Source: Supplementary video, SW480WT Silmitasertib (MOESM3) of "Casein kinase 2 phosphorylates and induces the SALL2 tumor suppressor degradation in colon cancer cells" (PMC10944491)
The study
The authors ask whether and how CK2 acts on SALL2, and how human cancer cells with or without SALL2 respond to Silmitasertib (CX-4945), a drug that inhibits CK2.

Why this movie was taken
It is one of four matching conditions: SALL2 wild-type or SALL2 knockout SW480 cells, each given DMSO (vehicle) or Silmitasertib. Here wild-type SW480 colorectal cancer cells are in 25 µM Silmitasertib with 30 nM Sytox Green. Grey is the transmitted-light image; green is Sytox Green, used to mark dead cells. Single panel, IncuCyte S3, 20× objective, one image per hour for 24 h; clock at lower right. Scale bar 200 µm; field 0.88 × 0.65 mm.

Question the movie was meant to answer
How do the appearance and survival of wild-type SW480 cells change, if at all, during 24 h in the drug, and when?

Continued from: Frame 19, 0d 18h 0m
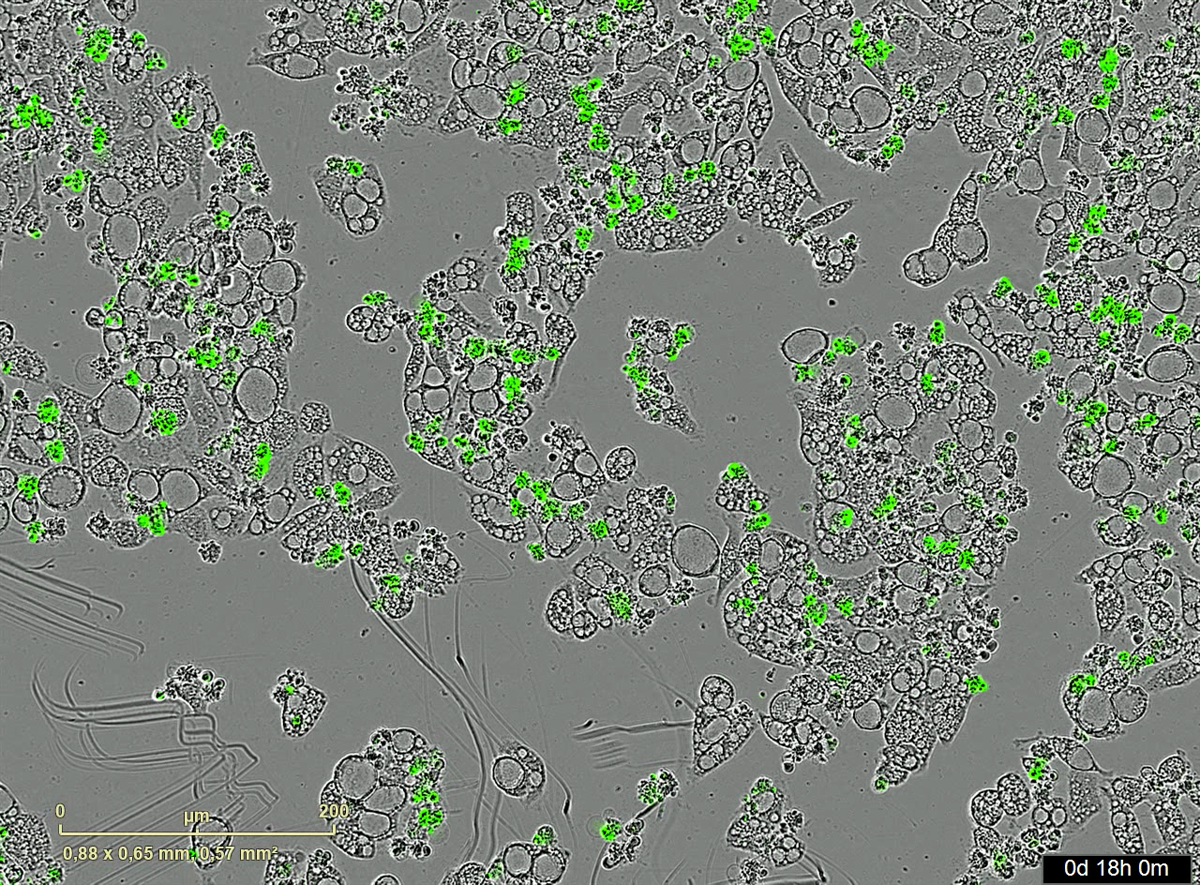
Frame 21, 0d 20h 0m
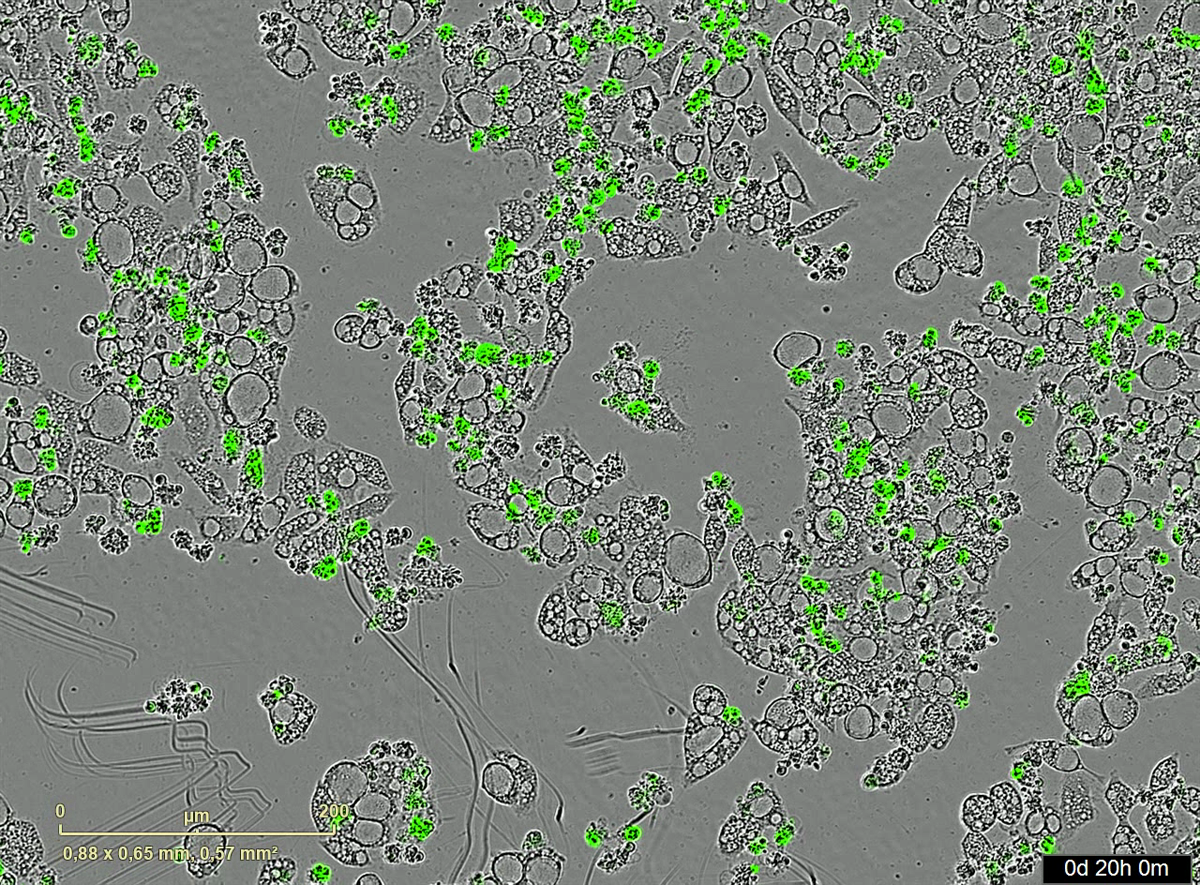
Cells are moving from vacuolation into contraction faster than they are losing membrane integrity, so the islands keep opening up. At the lower edge of the upper middle island, the sheet is still spread at 19 h; by 20 h part of it has pulled in and opened a gap, with more Sytox among the cells behind it. A smooth, foamy, rounded cell beside the island below stays intact to 19 h, then becomes a dark, knobbly, dye-negative body by 20 h.

A vacuolated cell next to a spindle-shaped neighbour fragments by 19 h and shows only weak Sytox by 20 h. This order again favours apoptotic-type blebbing followed by membrane failure, though caspase activity is not measured. Four hours after compacting, the lower-left cluster shows dye in only a couple of its knobs, so Sytox still lags.

Many giant vacuoles persist in dye-negative cells, including those of the isolated upper-left island.

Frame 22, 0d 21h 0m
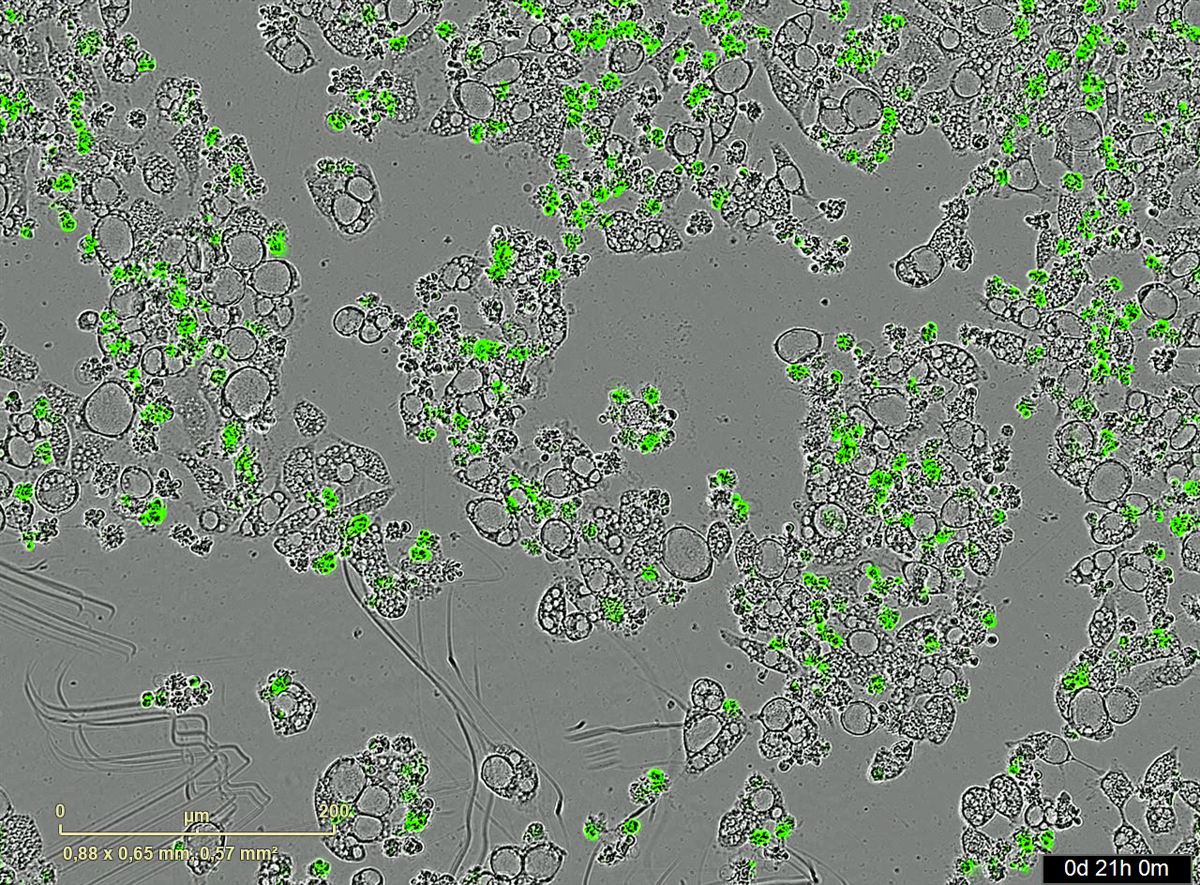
Contraction is now reaching cells that had stayed spread, and it still precedes membrane failure in many of them. In the three-cell strand beside the upper right island, the elongated vacuolated cell shrinks within the hour into a knobbly cluster. Its lower right neighbour, whose large vacuole was already granular at 20 h, loses it and becomes lobed, while the third cell keeps a giant one. All three exclude most Sytox, so vacuole loss again comes before dye entry, and touching cells with the same exposure do not commit together.

The order is not universal. In the lower middle island, a cell with a large clear vacuole at 20 h has lost it by 21 h and carries a compact, bright Sytox signal, so here vacuole loss and membrane failure fall within the same hour.

The spindle-shaped cell at the tip of the upper middle island also becomes a compact, lobed, dye-negative body. Its modest vacuoles suggest that a giant vacuole is not required for this apoptotic-like contraction.

The bridge between that island and the one below has pulled apart, consistent with failing adhesion. At the lower-left cluster, the signal that brightens belongs mainly to a small adjoining body that was weakly stained before the cluster compacted, and most of the cluster still excludes dye. Many giant-vacuole cells still remain sealed.

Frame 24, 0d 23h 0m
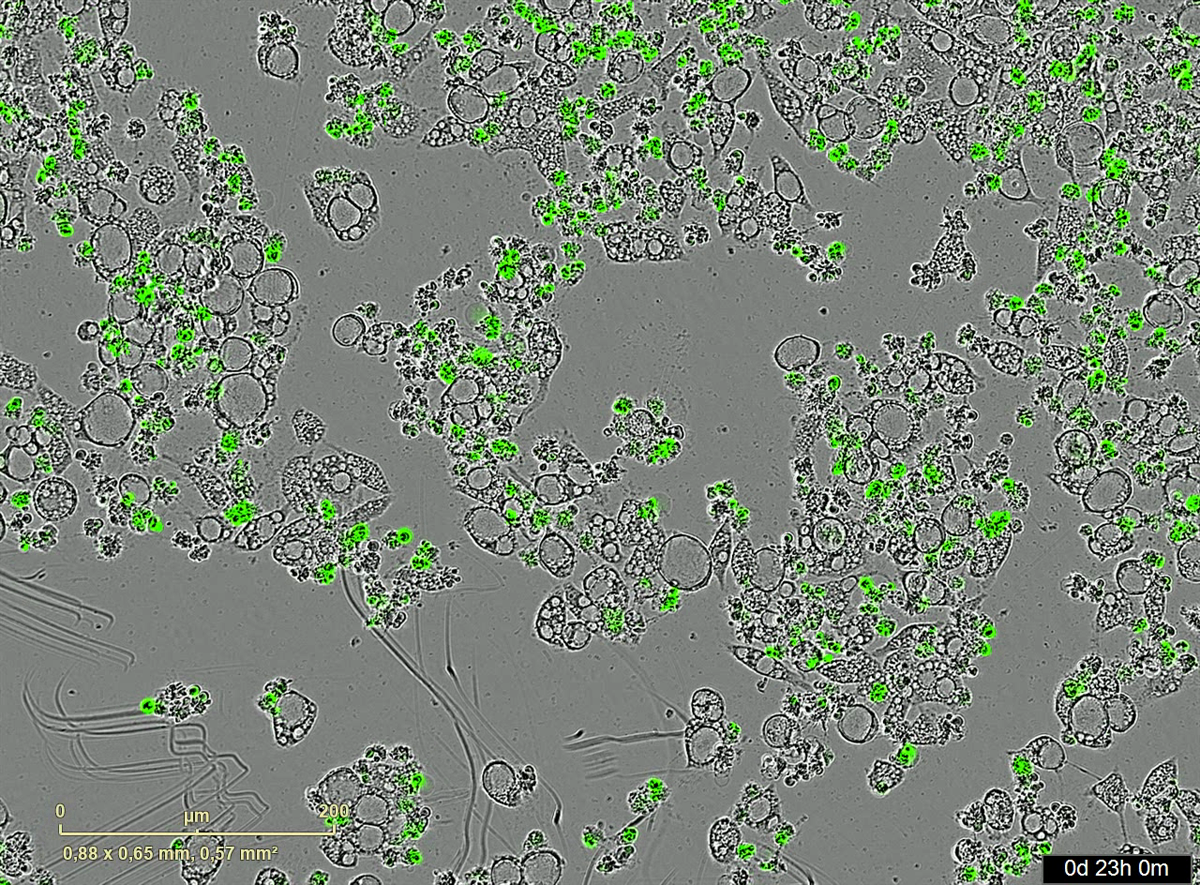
Contraction is claiming more of the remaining cells, still ahead of membrane failure. In the strand beside the upper right island, the last giant-vacuole cell stays smooth at 22 h and is a knobbly, dye-negative cluster by 23 h, so its commitment came an hour or two after its neighbours'. A foamy cell at the upper edge of the left-central island breaks into similar clumps by 22 h.

Vacuole loss is not required, however. Two isolated cells near the lower edge round up and form peripheral knobs while each keeps a large, clear vacuole. Cortical contraction and vacuole collapse are probably separable steps.

The loose knobbly cluster at the tip of the upper middle island gains strong Sytox by 23 h, consistent with secondary membrane failure. A faint, thin-walled bubble beside another dying cluster by 22 h may be a lytic bleb. Several spread or giant-vacuole cells still exclude dye, so survival remains uneven near the end of exposure.

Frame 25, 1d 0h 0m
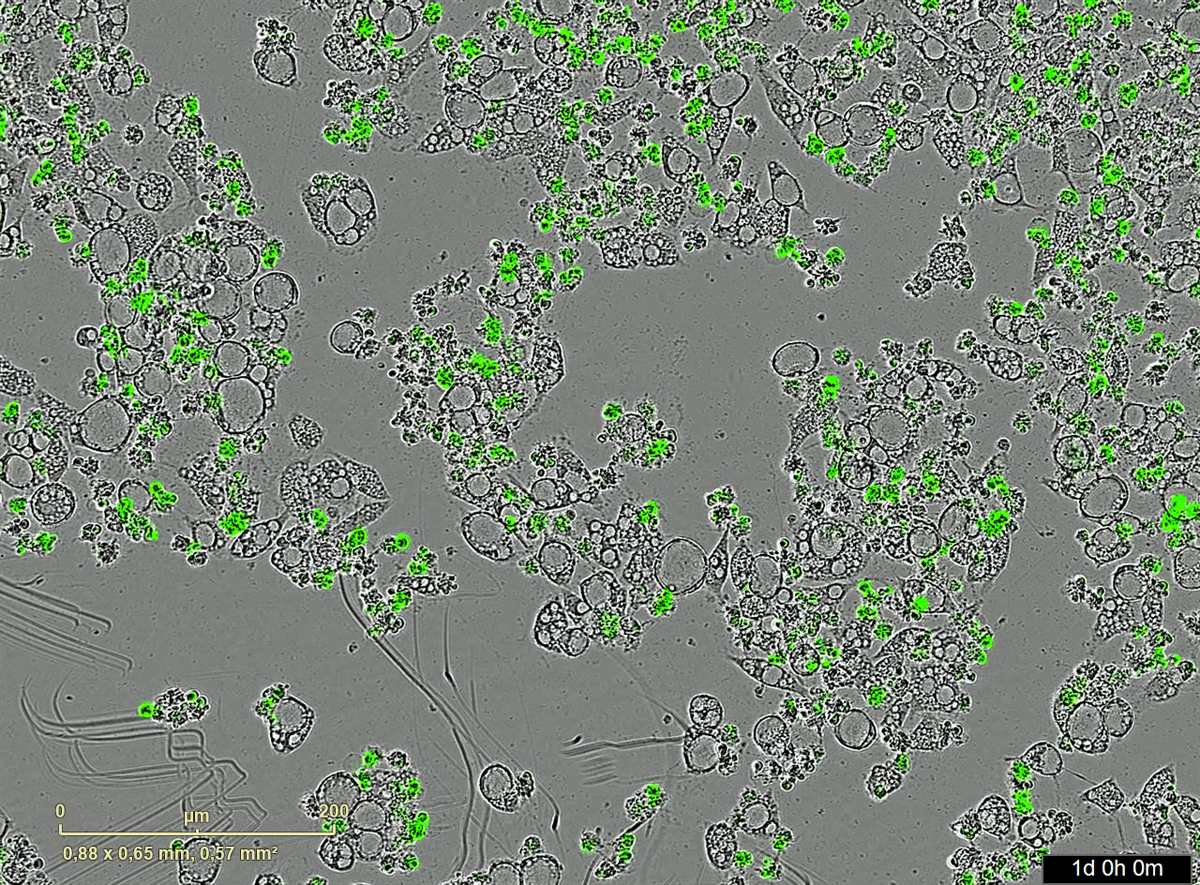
Membrane failure continues in some contracted cells, but the total stained area has been nearly flat since about 20 h, so new dye entry is now roughly balanced by fading of older signals. Among the cells beneath the tethered giant-vacuole cell at the tip of the right-hand island, a knobbly body gains a strong Sytox signal, as do knobs around the large lower-left island, again consistent with secondary membrane failure. In the lower part of the right-hand island, a compact, bright nucleus-like signal appears against a large vacuole whose outline persists. If both belong to one cell, its membrane failed without vacuole collapse. Elsewhere, a bright body beside this island's lower tip dims, so instantaneous Sytox still understates cumulative death.

The isolated upper-left island and several foamy cells remain attached and largely dye-negative. The population therefore ends the day in mixed states. Overall, vacuolation by 2-3 h precedes sporadic death from about 7-9 h, a steep rise in dye uptake from 12 to 20 h, and widespread contraction and fragmentation after 16 h. Only comparison with DMSO and with SALL2-knockout cells can show how much reflects the drug and SALL2.

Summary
SW480 cells begin as cohesive epithelial islands, mostly Sytox-negative, with a few dozen dead cells or fragments as background. In Silmitasertib, clear vacuoles appear in many cells by 2 h and in almost every island by 3 h. From 5 to 9 h they become fewer and larger, some exceeding 30 µm, probably by fusion plus fluid entry. This resembles the methuosis-like swelling of acidic, late-endosome-like vacuoles reported for the drug in colorectal lines (PMC6347595), but transmitted light cannot identify the compartment.

Plasma membranes mostly stay sealed during this phase. Some edge cells round up at 4-7 h; at least one probably divides, and several spread or rejoin their neighbours. Sytox-positive cells creep up from about 7-9 h. The stained area then rises steeply from 12 h to about nine times baseline at 20 h and stays nearly flat to 24 h. After 16 h many cells contract into knobbly clusters, often before dye entry, and the islands break apart as adhesion fails. This looks like apoptotic-type blebbing followed by secondary membrane failure, but in other colorectal lines a pan-caspase inhibitor did not restore viability (PMC6347595). Other dye signals appear beside persisting vacuoles. At 24 h, dead, fragmented and still-sealed vacuolated cells coexist.

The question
The movie answers the descriptive question clearly: wild-type cells vacuolate within 2-3 h, coarsen through 9 h, and lose viability progressively, mainly from 12 h. Contraction and fragmentation are widespread between 16 and 24 h. The 0, 9, 16, 20 and 24 h frames show this sequence. Survival is answered only partly. Sytox rises well above baseline, but it misses contracted cells that are still sealed and dead cells whose signal has faded, so no surviving fraction can be read directly. The plateau after 20 h does not mean that death stopped.

The matching movies support attribution to the drug: wild-type cells in DMSO do not show this vacuolation or break-up, and their stained area ends below its start. Knockout cells in the drug also vacuolate, but less, and their stained area rises about fourfold. That fits a weaker response without SALL2, yet the knockout field starts sparser and there is one field per condition, so a role for SALL2 is suggested, not shown. Neither CK2 activity nor SALL2 is reported here. CK2α knockdown alone caused vacuoles in colorectal work (PMC6347595) but not in cholangiocarcinoma cells (PMC6162756).

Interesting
1. Vacuole size does not set the time of death. The isolated upper-left island keeps large vacuoles for hours, while a spindle-shaped cell with modest ones contracts by 21 h. Swelling and commitment to death may be separable. Confidence is moderate. Track single cells with a caspase-3/7 reporter; block vacuolation with bafilomycin A1, which prevents it in colorectal cells (PMC6347595), and separately test whether zVAD stops the contraction.

2. Vacuoles are lost before clear dye entry in some cells (lower-left cluster, 15-16 h; strand, 20-23 h) and within the same hour in another (lower middle island, 20-21 h). In a few places they seem to outlast dye entry, but the dye could mark a neighbour. This could mean two death routes, or one route with variable timing. The first order is fairly certain, the last is not. Image every few minutes with dextran, LAMP1, annexin V and a nuclear label.

3. Vacuolated cells may still divide and spread. A vacuolated cell that rounds at 4-5 h is replaced by two cells by 6-7 h, and the islands cover more substrate by 9 h. Confidence is moderate for the division and low for the cause of the spreading, because islands in DMSO spread too. A nuclear label would separate division, swelling and reattachment, and show when the G2/M arrest reported at 24 h in colorectal cells (PMC6347595) begins.

